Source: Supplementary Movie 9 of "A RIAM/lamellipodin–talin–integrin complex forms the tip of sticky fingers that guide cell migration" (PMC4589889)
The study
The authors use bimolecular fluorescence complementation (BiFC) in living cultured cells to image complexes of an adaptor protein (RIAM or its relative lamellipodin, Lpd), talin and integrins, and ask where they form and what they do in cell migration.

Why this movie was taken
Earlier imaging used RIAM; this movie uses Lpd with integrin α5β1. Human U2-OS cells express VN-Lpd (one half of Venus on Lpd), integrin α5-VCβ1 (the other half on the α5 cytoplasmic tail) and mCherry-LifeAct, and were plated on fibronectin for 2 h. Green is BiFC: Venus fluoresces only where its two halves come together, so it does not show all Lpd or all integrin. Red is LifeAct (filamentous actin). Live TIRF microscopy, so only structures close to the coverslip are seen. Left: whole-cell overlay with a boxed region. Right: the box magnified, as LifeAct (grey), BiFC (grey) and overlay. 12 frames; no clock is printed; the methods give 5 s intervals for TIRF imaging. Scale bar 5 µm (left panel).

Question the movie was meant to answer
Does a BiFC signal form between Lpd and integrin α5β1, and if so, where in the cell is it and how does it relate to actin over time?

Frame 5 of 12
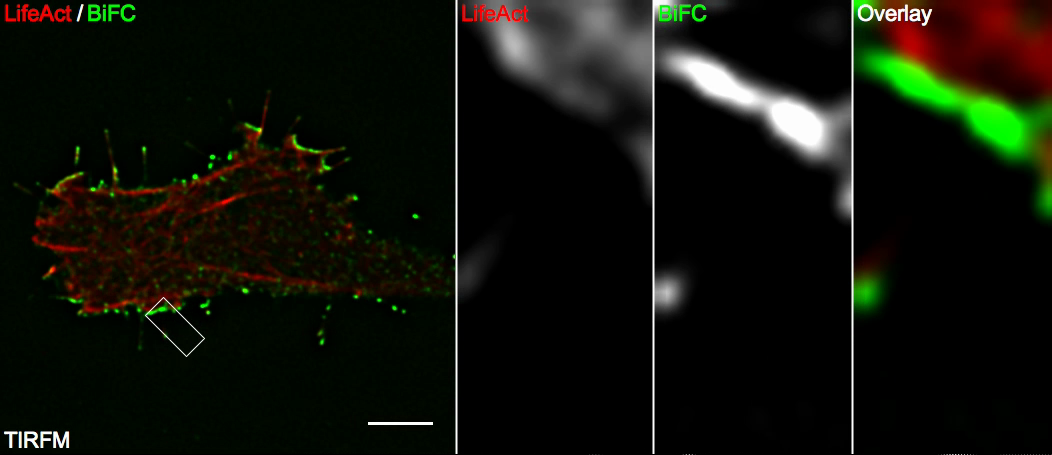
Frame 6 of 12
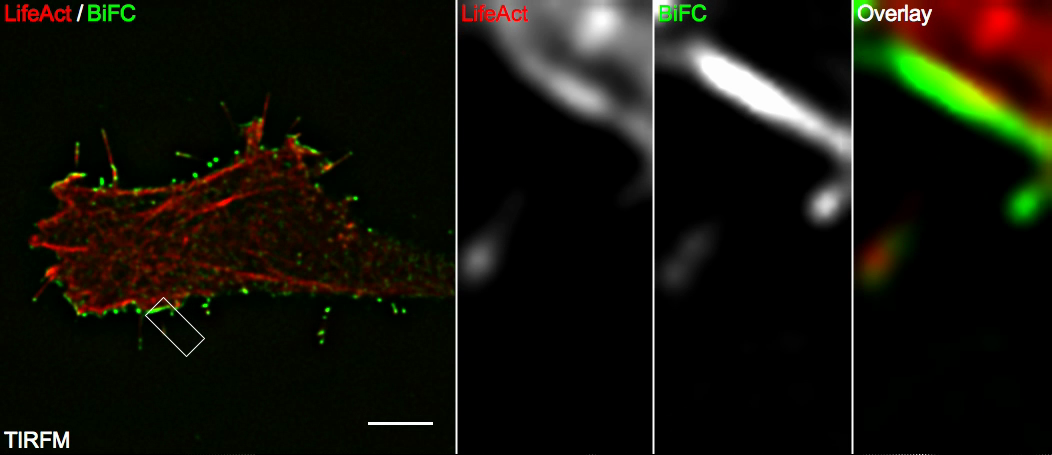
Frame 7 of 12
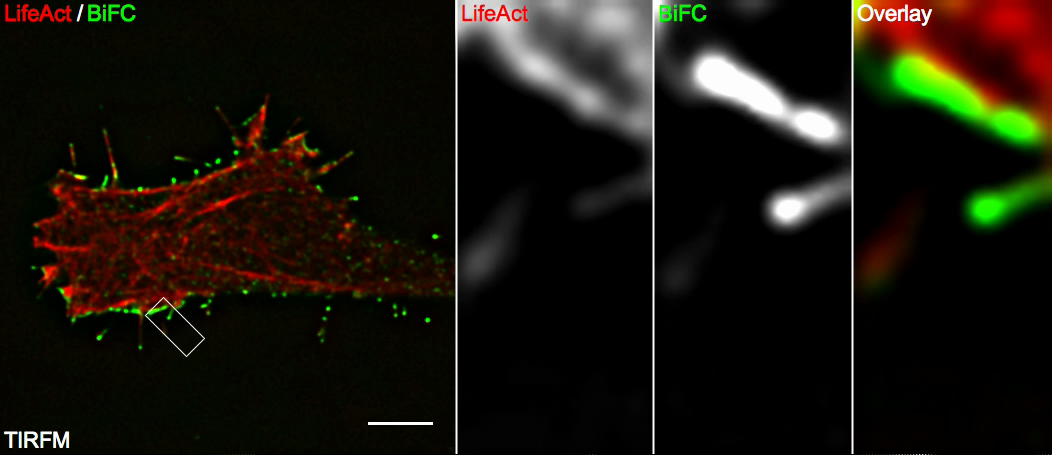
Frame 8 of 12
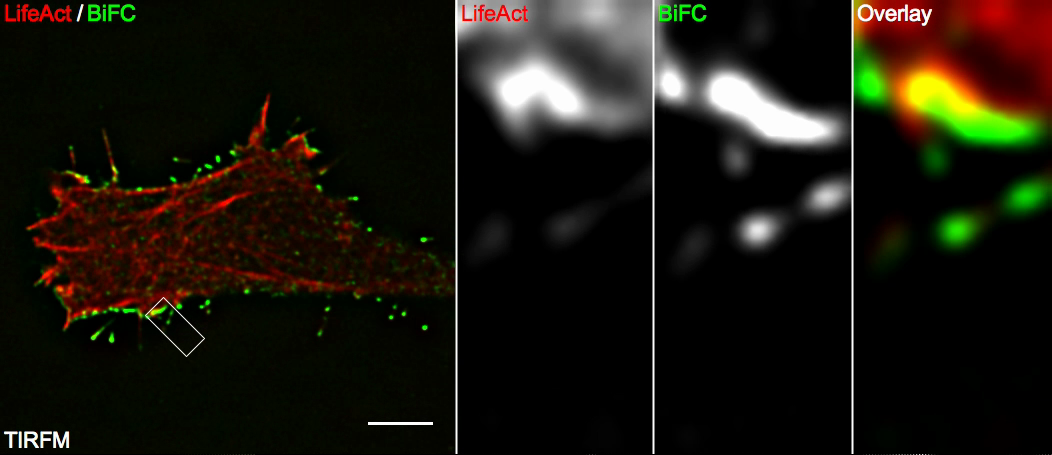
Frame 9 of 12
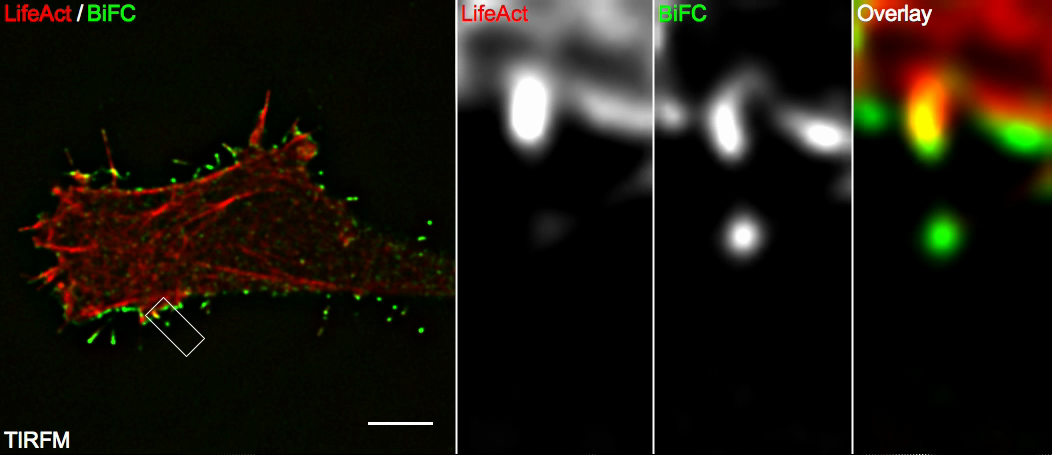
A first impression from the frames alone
BiFC gathers at the edge before the local actin burst that becomes a filopodium. Seen: BiFC forms a near-continuous bright streak along this edge in frames 5–7. The LifeAct rim brightens behind it in frame 6, a dense focus with a spur appears in frame 8, and a BiFC-capped rod follows in frame 9. The streak is therefore in place about 10–15 s (at 5 s per frame) before the focus. Known: clusters of Lpd and Ena/VASP at the leading edge can start filopodia. Inference: the integrin-bearing complex may mark or prime the initiation site. One event cannot show cause, and BiFC lines much of the edge without forming rods.

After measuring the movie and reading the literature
Adhesion-complex streak precedes one actin burst, cause untested
At one spot on one cell edge a band of lamellipodin–integrin signal was in place about 15 seconds before a local burst of actin that grew into a rod, but the signal at the rod's tip probably came from an older finger, and across four cells the two signals mostly rise together.

Filopodia start where actin bundles converge or are nucleated at the cell edge. Lamellipodin (Lpd) recruits Ena/VASP, so a Lpd–integrin complex waiting at a future site is a reasonable idea. The test it most needs, edge-tracked timing over many births in unsaturated fast data, was not run. What follows is one event and four cells.

At the boxed edge the order the first reader gave is broadly right. Streak BiFC is high in frames 5-8 (192, 198, 214, 165, against 97 in frame 4). Local actin, corrected for whole-cell brightness, is flat to frame 7 (0.90-1.16), triples in frame 8 (3.27) and reaches 5.67 in frame 11. The lead is about 15 s.

Three details change its meaning. First, whole-cell LifeAct nearly doubles between frames 5 and 7, so much of the frame-6 rim rise is global (+68% raw, +21% corrected). Second, part of this edge already carried BiFC in frames 2-4, next to an earlier bright actin focus. Third, in frame 9 the cap was a separate dot beyond an actin-free gap; it can be linked to an older finger, and the rod met it in frame 10. The linking is inference.

Along whole edges, BiFC and LifeAct correlate best at zero lag in 4 of 4 cells. In this cell BiFC is below its local mean one frame before the steepest actin rises and jumps with them. Measurements against my reading: a BiFC-leading asymmetry in 3 of 4 cells in the first analysis; in this cell it persists in two of three band choices (+0.13, +0.09) and vanishes only in the tightest (+0.03); in Movie 10 it persists in all three. Bursts are likelier after BiFC-rich frames here (9.7% against 3.5%) and in Movie 10 (5.3% against 2.4%), though over 90% of such frames are not followed by one. In Movie 1 there is no lead.

Seen: one sequence and a mainly simultaneous rise. Untested: cause and mechanism. Saturation, deconvolution and BiFC's stabilisation of complexes limit kinetic claims.

In the passages read, the paper puts the complex at tips and edges but does not time it against initiation; Fig. 5b uses another part of this cell. Elsewhere β1 integrin and actin gather before filopodia (PMC5651867) and ENA/VASP rise at future bases (PMC5626553). What would be new is only the Lpd–integrin complex in that role, and it is not established here.

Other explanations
(a) The complex marks or primes the initiation site, presumably through Lpd–Ena/VASP: about 20%. For: streak three frames ahead at 1 of 1 site; raised burst odds and pre-burst rank in 2 of 2 cells with enough bursts (60 and 72); surviving asymmetry in Movie 10, +0.09 [0.04, 0.15]. Against: BiFC below its own mean just before rises in the main movie; asymmetry near zero in Movie 1 (+0.03, 0.00, -0.02) and, in Movie 8, +0.05, +0.01, -0.16, all including zero; in the tight band the regression runs actin-to-BiFC in the main movie (0.11 [0.04, 0.17] against 0.03 [-0.02, 0.08]) and in Movie 1 (0.08 [0.02, 0.13] against -0.01). The rank test does not separate generally active sites from timing.
(b) An existing filopodium outside the TIRF field dropped back, so nothing new started: about 15%. For: 1.2 µm in one frame, BiFC tip visible before the rod, and the Fig. 1 legend says tips lift out of the TIRF plane. Against: focus and stub come first and the rod lengthens over frames 9-12.
(c) Brightness artefact: explains much of the frame 6 rim rise, not the frame 8 burst.
(d) BiFC persistence: Venus halves can stabilise a complex (paper text), so BiFC may report old complexes. Not excluded; compatible with all readings.

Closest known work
Nearest, PMC5651867 (opened, passages): triple-colour TIRF; integrin-β1, vinculin, actin and Arp2/3 gather at discrete leading-edge points before myosin X and before filopodia extend. Same: β1 integrin pre-accumulates at initiation sites. Differs: total β1, not the Lpd–β1 complex. Left as new: only whether the Lpd–integrin complex itself precedes actin, which is not established here.
PMC5626553 Filopodyan (opened, passages): ENA and VASP rise at predicted base positions before filopodia form (ENA peak 2 s before, n=52-53; VASP n=31), with a membrane control. Same question with adequate numbers; differs: Lpd's partners, Xenopus growth cones, no integrin.
PMC10022686 (opened, passages): Lpd (RAPH1) reaches filopodia tips via MYO10 and is at the lamellipodial edge; no initiation timing found in the passages.
PMC4543927 (opened, passages; abstract): Lpd clusters Ena/VASP and tethers it to F-actin; a mechanism for priming.
PMC8456781 (opened, search words gave no match; abstract): active integrins at MYO10 filopodia tips through talin and MYO10.
PMC11006392 (not opened; abstract opening): Ena–TOCA-1 in filopodial protrusion.

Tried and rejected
Automatic tip tracking by threshold across four zooms hit bright border pixels in three movies and was not used; tips here come from checks. The first fixed-band lag analysis depends on the band chosen. The lagged correlation at the single focus (0.74 at +3 frames) rests on one event chosen by its outcome, so it shows no rule. Not done: edge-tracked windows, correlation with edge velocity, a count of individual filopodium births with and without prior BiFC. Windows on one edge are not independent cells; four cells is the real number. Movie 8's bursts (4) and rises (5-10) are too few to judge; Movie 1 gave no bursts at the threshold. The raised burst odds were not tested for excess over generally active sites.

